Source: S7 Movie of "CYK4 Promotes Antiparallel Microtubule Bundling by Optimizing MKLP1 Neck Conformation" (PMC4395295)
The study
The authors examine how the non-motor subunit CYK-4 contributes to the working of the kinesin-6 ZEN-4 (MKLP1) in centralspindlin, using high-speed atomic force microscopy (AFM), FRET and in vitro assays.

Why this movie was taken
It collects further examples of independent molecules. There are no cells: purified recombinant C. elegans proteins lie on mica in buffer. Rows, top to bottom: Z775mAG (full-length ZEN-4 tagged with mAG) without salt; Z775mAG; Z601 (ZEN-4 1–601, no C-terminal tail or mAG); Z775mAG/C120 (with CYK-4 1–120); Z601/C120; Z601/C40G (CYK-4 1–40 fused to a short GCN4 coiled coil). Lower five rows: 25 mM KCl. Orange shows height above the mica (brighter is higher). The left column is pseudocoloured by the authors' assignment: yellow, ZEN-4 motor domains; cyan, neck region; magenta, ZEN-4 coiled coil and flexible tail; green, ZEN-4 C-terminal domain plus mAG; red, CYK-4 coiled coil. Clips are described as 5 s; no clock is printed. Scale bar 20 nm.

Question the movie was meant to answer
What shape do the molecules have, how do their parts move, and do these differ between constructs?

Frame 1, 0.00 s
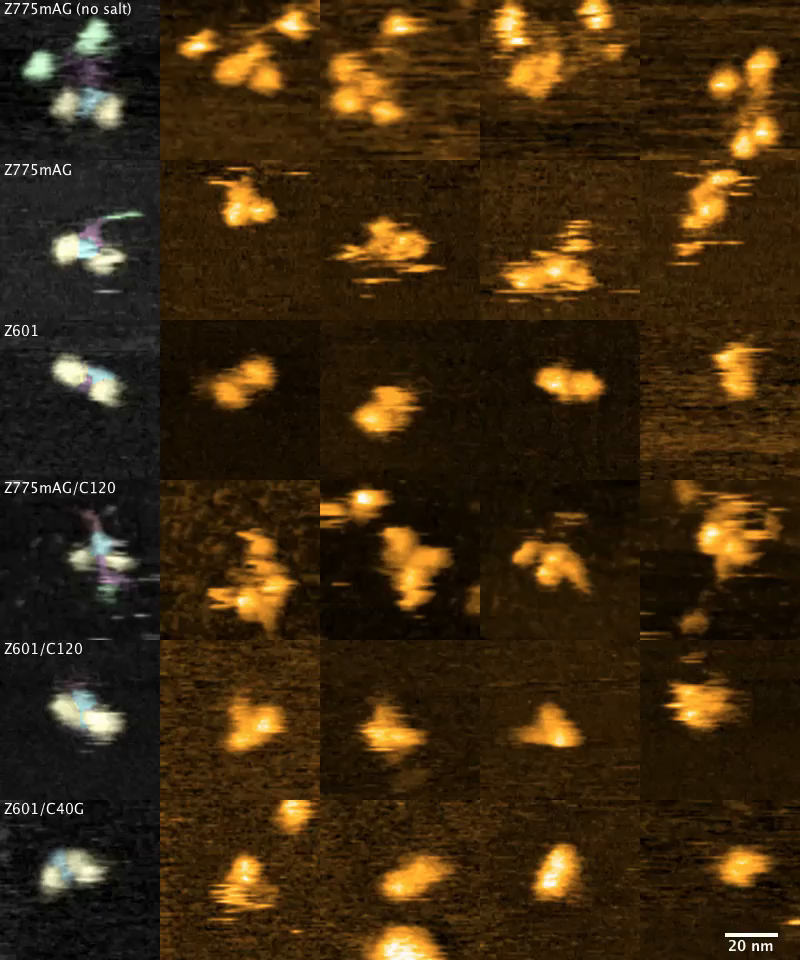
Each particle is probably a dimer of the kinesin-6 ZEN-4, alone or bound to a CYK-4 fragment. In dividing cells, two ZEN-4 and two CYK-4 subunits form centralspindlin, which bundles antiparallel microtubules at the central spindle and supports cytokinesis. ZEN-4's two motor domains join through an unusually long neck to a coiled coil and a flexible tail, and CYK-4 is known to bind that neck (PMC7876049). The experiment asks whether this binding reshapes the neck and restrains the motor domains.

Without salt, full-length ZEN-4 lies spread on the mica: in the authors' assignment, paired motor domains flank the neck, and a faint tail leads to two separate C-terminal/mAG globules. In 25 mM KCl the motor domains remain resolved, but the tail and mAG break into streaks along the scan lines, probably because they are held weakly and move during the scan. Z601, lacking the tail, shows mostly two lobes. Z775mAG/C120 has projections on opposite sides of the motor pair, assigned to the CYK-4 coiled coil and the ZEN-4 tail. Several Z601/C120 and Z601/C40G particles look more compact, triangular or oval, which would fit a CYK-4-organised neck, but orientation on the mica could also explain it. One frame cannot yet show how mobile the motor domains are.

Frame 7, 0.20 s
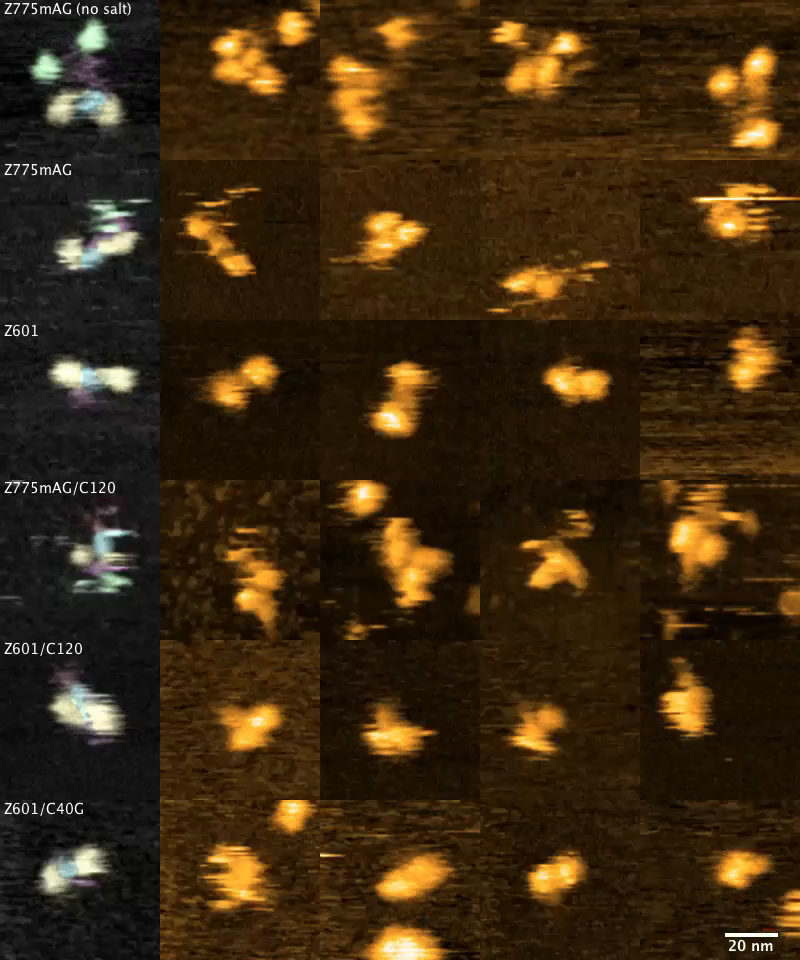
Without CYK-4, the two ZEN-4 motor domains are changing their spacing and direction on a sub-second scale, as expected if the neck between them is flexible. In Z601, which has no tail, the motor domains of the colour-assigned molecule swing into a line with the neck exposed between them, and those of another pull apart, the latter already by 0.10 s; a third stays close-paired. Some full-length Z775mAG molecules in salt also open from a compact pair into a chain, while the tail and mAG streak differently in each scan, supporting their weak attachment. Without salt, several globules stay put and others shift, so the mica may hold these molecules more firmly, although they are scanned only every 0.15 s, against 0.10 s for most others.

With CYK-4 fragments, several motor pairs stay close: two Z601/C120 molecules keep their compact outline, and a Z601/C40G pair turns without separating. This fits a restrained neck. However, the assigned Z601/C40G stretches to about 33 nm at 0.10 s, when the authors leave it unassigned, and is short again by 0.20 s, and other Z601/C120 and Z775mAG/C120 particles change shape, so the restraint is not rigid. Most clips run at true speed, but the assigned Z775mAG/C120 was scanned every 0.20 s and plays at twice its true speed. Thermal motion is the likely driver, though tip contact could contribute.

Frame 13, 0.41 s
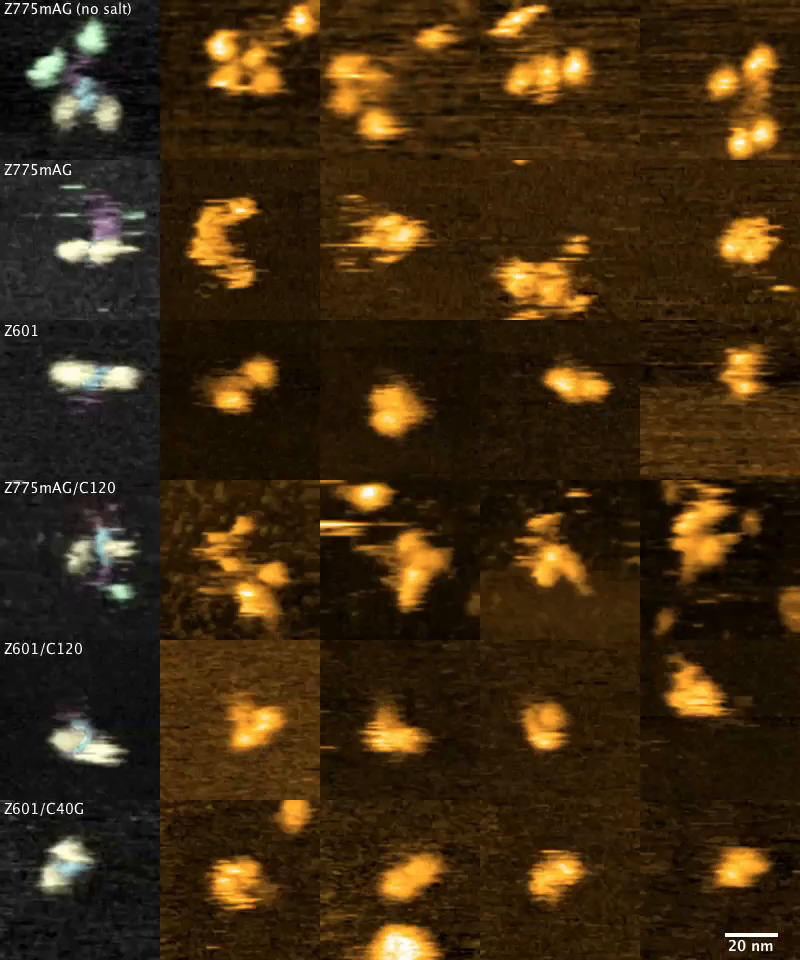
The ZEN-4 motor domains separate and come back together, so the neck behaves as a flexible joint rather than coming apart. The Z601 dimer that had pulled apart is compact again by 0.31 s and stays so. The colour-assigned Z601 swings out of line, with the neck between its motor domains, then realigns by 0.41 s. In salt, one full-length Z775mAG goes from a straight chain to a broad triangle to an arc. Such large changes between successive scans suggest motion fast enough that each scan may blend several shapes.

Without salt, the assigned motor domains swing to one side of the neck while both C-terminal/mAG globules stay nearly in place. The mica therefore seems to anchor the ends more than the motor domains.

With CYK-4 fragments, two Z601/C120 and three Z601/C40G particles stay compact while their outlines shift, and one Z775mAG/C120 keeps its forked shape. This still fits a restrained neck, though one Z601 without CYK-4 also stays close-paired, so the difference is only a tendency.

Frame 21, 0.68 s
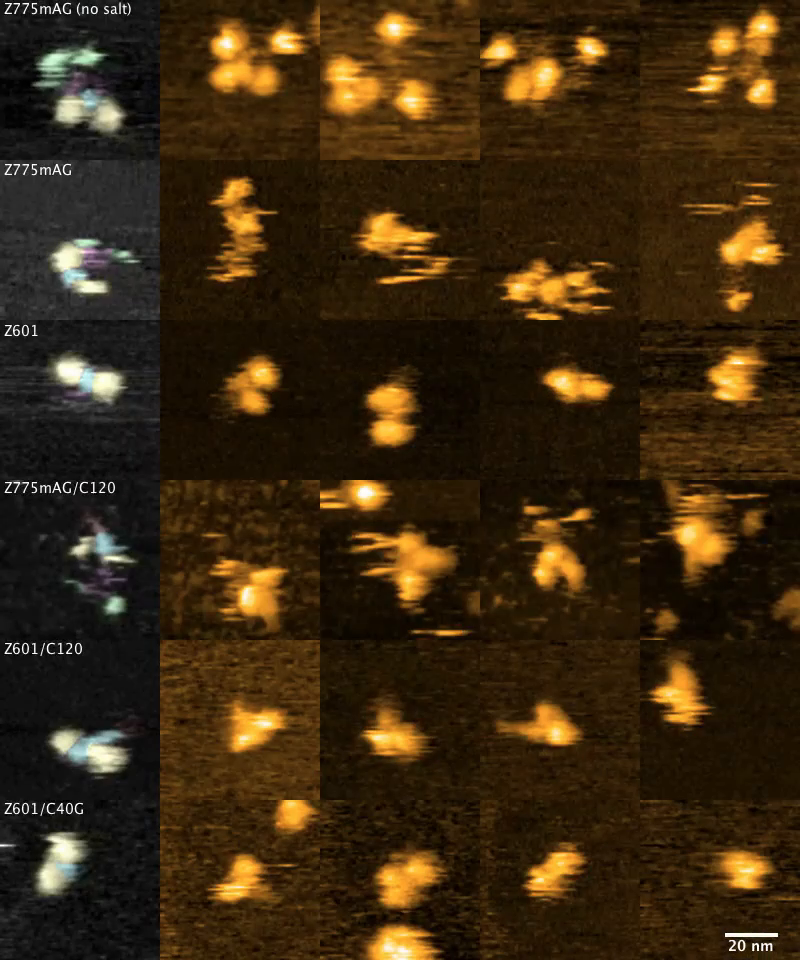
The ZEN-4 neck keeps working as a reversible flexible joint. The Z601 dimer that had closed up stays compact at 0.51 s, then reopens into two distinct motor domains by 0.65 s, so this dimer has now opened twice. In the colour-assigned Z601, the motor domains draw together and tilt; another Z601 still stays close-paired. In salt, the assigned full-length motor domains go from a line to a close pair to a bent arrangement with the neck exposed, while a second molecule changes from an arc to a ragged chain.

Without salt, the assigned C-terminal/mAG globules shift and streak while the motor domains hold nearly still, so my earlier idea that the mica anchors the ends more firmly does not hold generally.

With CYK-4, Z601/C40G motor pairs turn or change outline but stay together. Two Z601/C120 particles keep their outline, whereas another extends a side projection, possibly a coiled coil swinging onto the mica. In the assigned Z601/C120, the neck and CYK-4 coiled coil swing together by roughly 75° about the motors by 0.65 s, while the motors stay paired beside the neck. CYK-4 binding therefore probably limits motor separation without freezing the complex.

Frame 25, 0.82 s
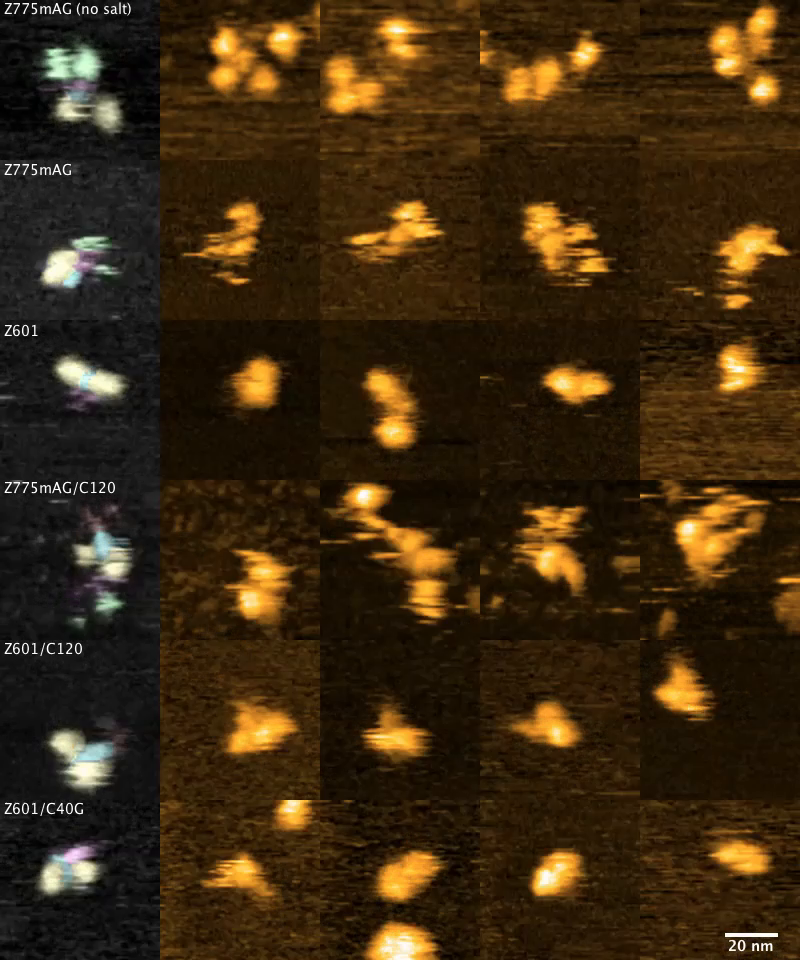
The ZEN-4 neck lets the motor domains part and re-pair without CYK-4, here in opposite directions in two Z601 dimers. In the one that had reopened by 0.65 s, the motor domains are still in contact at 0.68 s, then stretch apart until a bent bridge, probably the neck, shows between them by 0.82 s. A neighbouring dimer, two-lobed since the start, draws into a single compact body over the same time. The Z601 that stayed close-paired earlier still does. In salt, the assigned full-length motor domains pass from a bent arrangement through a chain to a close pair.

Without salt, individual globules relocate while others stay put: one molecule's isolated globule joins the upper pair, suggesting that the mica holds each domain separately.

With CYK-4 fragments, most Z601 complexes keep triangular or oval outlines. The assigned Z601/C40G pair swings from stacked to side by side around the neck, and Z775mAG/C120 keeps projections on opposite sides of its motor domains. CYK-4 therefore seems to favour a compact arrangement that still pivots, although the assigned Z601/C120 motor domains also shift around their neck.

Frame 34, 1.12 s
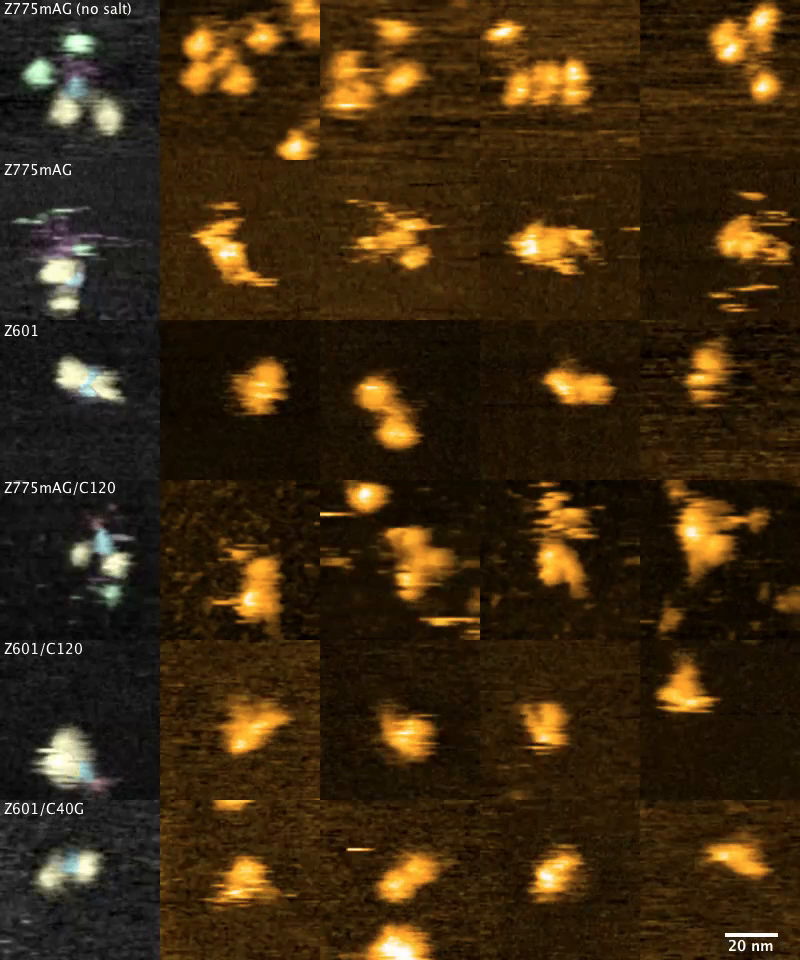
The C-terminal/mAG domains of full-length ZEN-4 move on their flexible tails largely independently of the motor domains. Without salt, the assigned mAG globules go from side by side to stacked by 0.92 s, then spread apart by 1.09 s, while the motor domains shift less. In a neighbouring molecule, the globule that had joined the upper pair stays against it, whereas another molecule's outlying globule breaks into streaks and then settles in a row with its other domains by 1.09 s, so some mica contacts last and others are reversible. In salt, tails and mAG still streak.

The widely stretched Z601 dimer draws back into contact by 0.92 s, then its motor domains swing into a diagonal, again with little sign of dissociation. Two others stay close-paired.

With CYK-4, Z775mAG/C120 keeps its projections on opposite sides. However, the assigned Z601/C120 motor domains lie in a line at 0.92 s and close up by 1.02 s, with the neck and CYK-4 coiled coil now on another side, and the assigned Z601/C40G pair ends with the neck exposed between its motors. CYK-4 therefore biases the neck toward compact shapes at most; these complexes still open and pivot.

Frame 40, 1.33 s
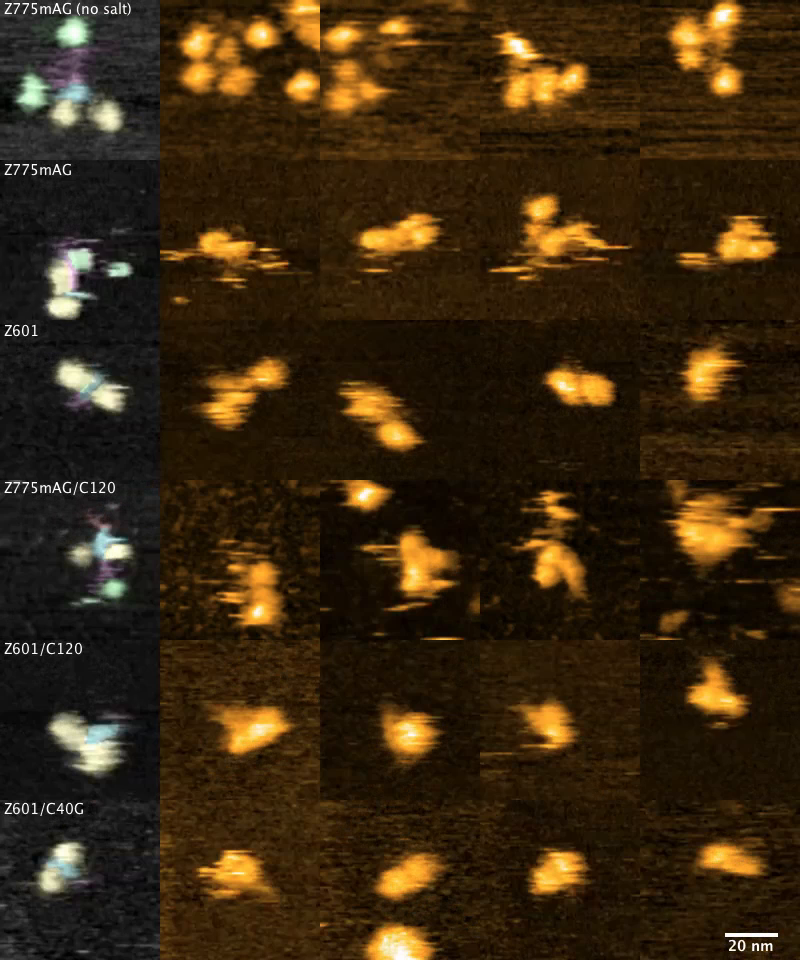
The ZEN-4 motor domains keep moving on a flexible neck, and within a dimer one can be held while its partner roams. A Z601 dimer that was compact at 1.12 s begins to part by 1.22 s and is wide open by 1.33 s, one motor domain rounded and the other streaked. The neighbouring, still extended Z601 also ends with one distinct and one blurred motor domain. Probably the mica pins one motor domain while thermal motion moves the other. Two further Z601 dimers stay close-paired.

Without salt, one assigned C-terminal/mAG globule moves down beside the motor domains while the other stays at the far end, showing the tail's reach. In salt, the assigned mAG resolves as a globule by 1.22 s and as two separate ones by 1.33 s, so its streaking reflects intermittent attachment.

With CYK-4, the assigned Z601/C120 motors part and the neck changes side, whereas the assigned Z601/C40G pair closes up. Z775mAG/C120 keeps its opposed projections, and other complexes stay compact, so CYK-4 still looks like a bias rather than a lock.

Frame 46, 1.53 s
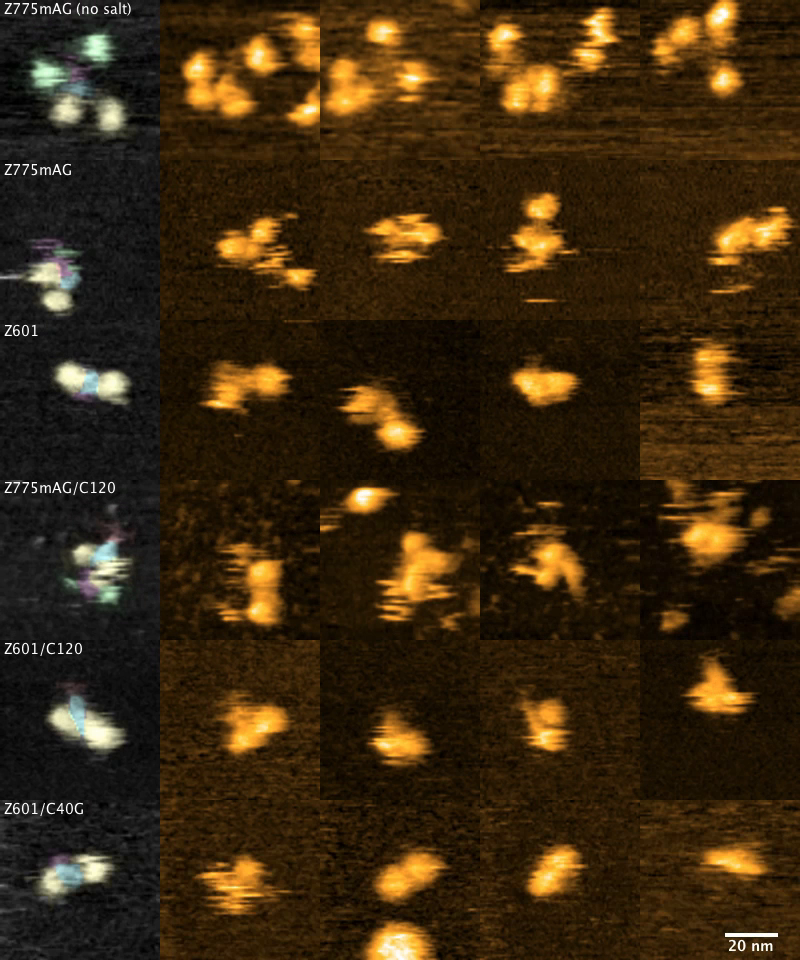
Direct support now comes for the idea that one ZEN-4 motor domain can be held while its partner roams on the flexible neck. In the Z601 dimer that was already extended before this interval, the blurred motor domain folds back against its rounded partner by 1.43 s and swings out again by 1.53 s, while the rounded one stays nearly in place. A full close-and-reopen thus takes no more than about 0.2 s. The other wide Z601, opened by 1.33 s, stays open in all three scans, its roaming motor changing shape while the rounded one holds its place. The assigned Z601 pair levels out with the neck visible between its motors.

Without salt, the assigned mAG globule that sat beside the motor domains moves away from them as the motors stay put. In another molecule, the globule that had joined the upper pair leaves it by 1.39 s, so that mica contact was reversible. In salt, one full-length molecule fans into streaks at 1.43 s and is compact again by 1.53 s, so its loosened parts remain tethered.

With CYK-4, the assigned Z601/C40G motors go from paired to separated around the neck, and the Z601/C120 pair reorients while touching. Z775mAG/C120 keeps opposed projections, though its mAG draws nearer the motors. CYK-4 still permits pivoting, but no comparably wide opening appears here.

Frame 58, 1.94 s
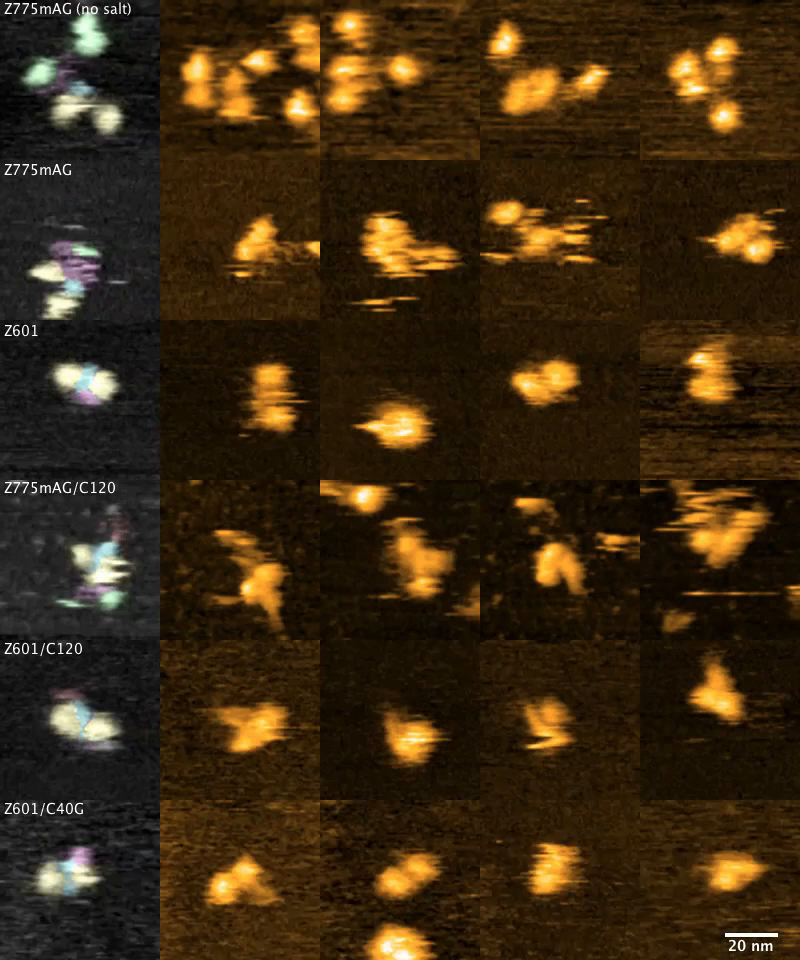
The Z601 dimers again close and reopen on the flexible neck. In the dimer with the pinned motor, the roaming motor domain closes toward its held partner by 1.67 s, stretches away across a bridge that is probably the neck by 1.73 s, and merges with it into one compact body by 1.94 s. The held domain barely moves, supporting local pinning. At 1.73 s the roamer is itself sharply resolved, so it probably settles on the mica briefly. The other extended Z601 closes by 1.67 s, then parts along a new axis by 1.94 s.

Without salt, one molecule's streaked domain resolves into a globule at a new position while its other globules stay near theirs. In salt, tails and mAG still streak.

With CYK-4, the assigned Z775mAG/C120 motors draw together to about 8 nm on one side of the neck in two scans from 1.63 s, then flank it again by 1.84 s, so even here the neck does not always lie between them. The assigned Z601/C40G motors close, then part around the neck, while the Z601/C120 pair stays in contact. Another Z775mAG/C120 gains a slender projection, possibly a coiled coil settling onto the mica. Compactness thus remains a bias, with pivoting preserved.

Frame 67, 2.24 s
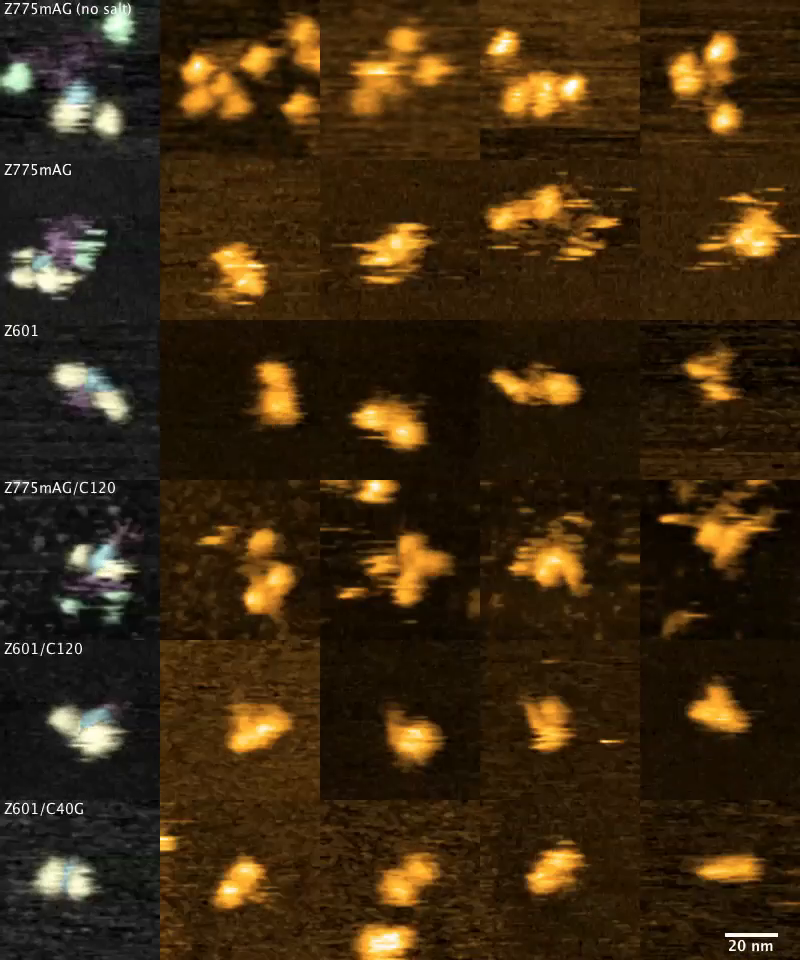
The C-terminal/mAG domains of full-length ZEN-4 now show how far their tails let them range. Without salt, the two assigned globules settle about twice as far apart by 2.14 s, roughly 40 nm by the scale bar, and remain so at 2.24 s, with the streaked tail between them. The motor domains hardly move, so the tail probably transmits little of this displacement to them.

The pinned Z601 dimer stays closed until 2.18 s, longer than its earlier quick closures, then parts again by 2.24 s. Another Z601 goes from touching motor domains at 2.11 s to an extended, bridged shape, and the assigned pair tilts into a diagonal. Opening thus looks irregular, as expected for thermal motion.

With CYK-4, the assigned Z601/C40G motors close around the neck, and the Z601/C120 motors stay in contact while the neck shifts to one side. One Z775mAG/C120 separates a globule from its main body by 2.24 s; whether that is a motor domain or mAG is unclear, so it does not yet contradict the compactness bias.

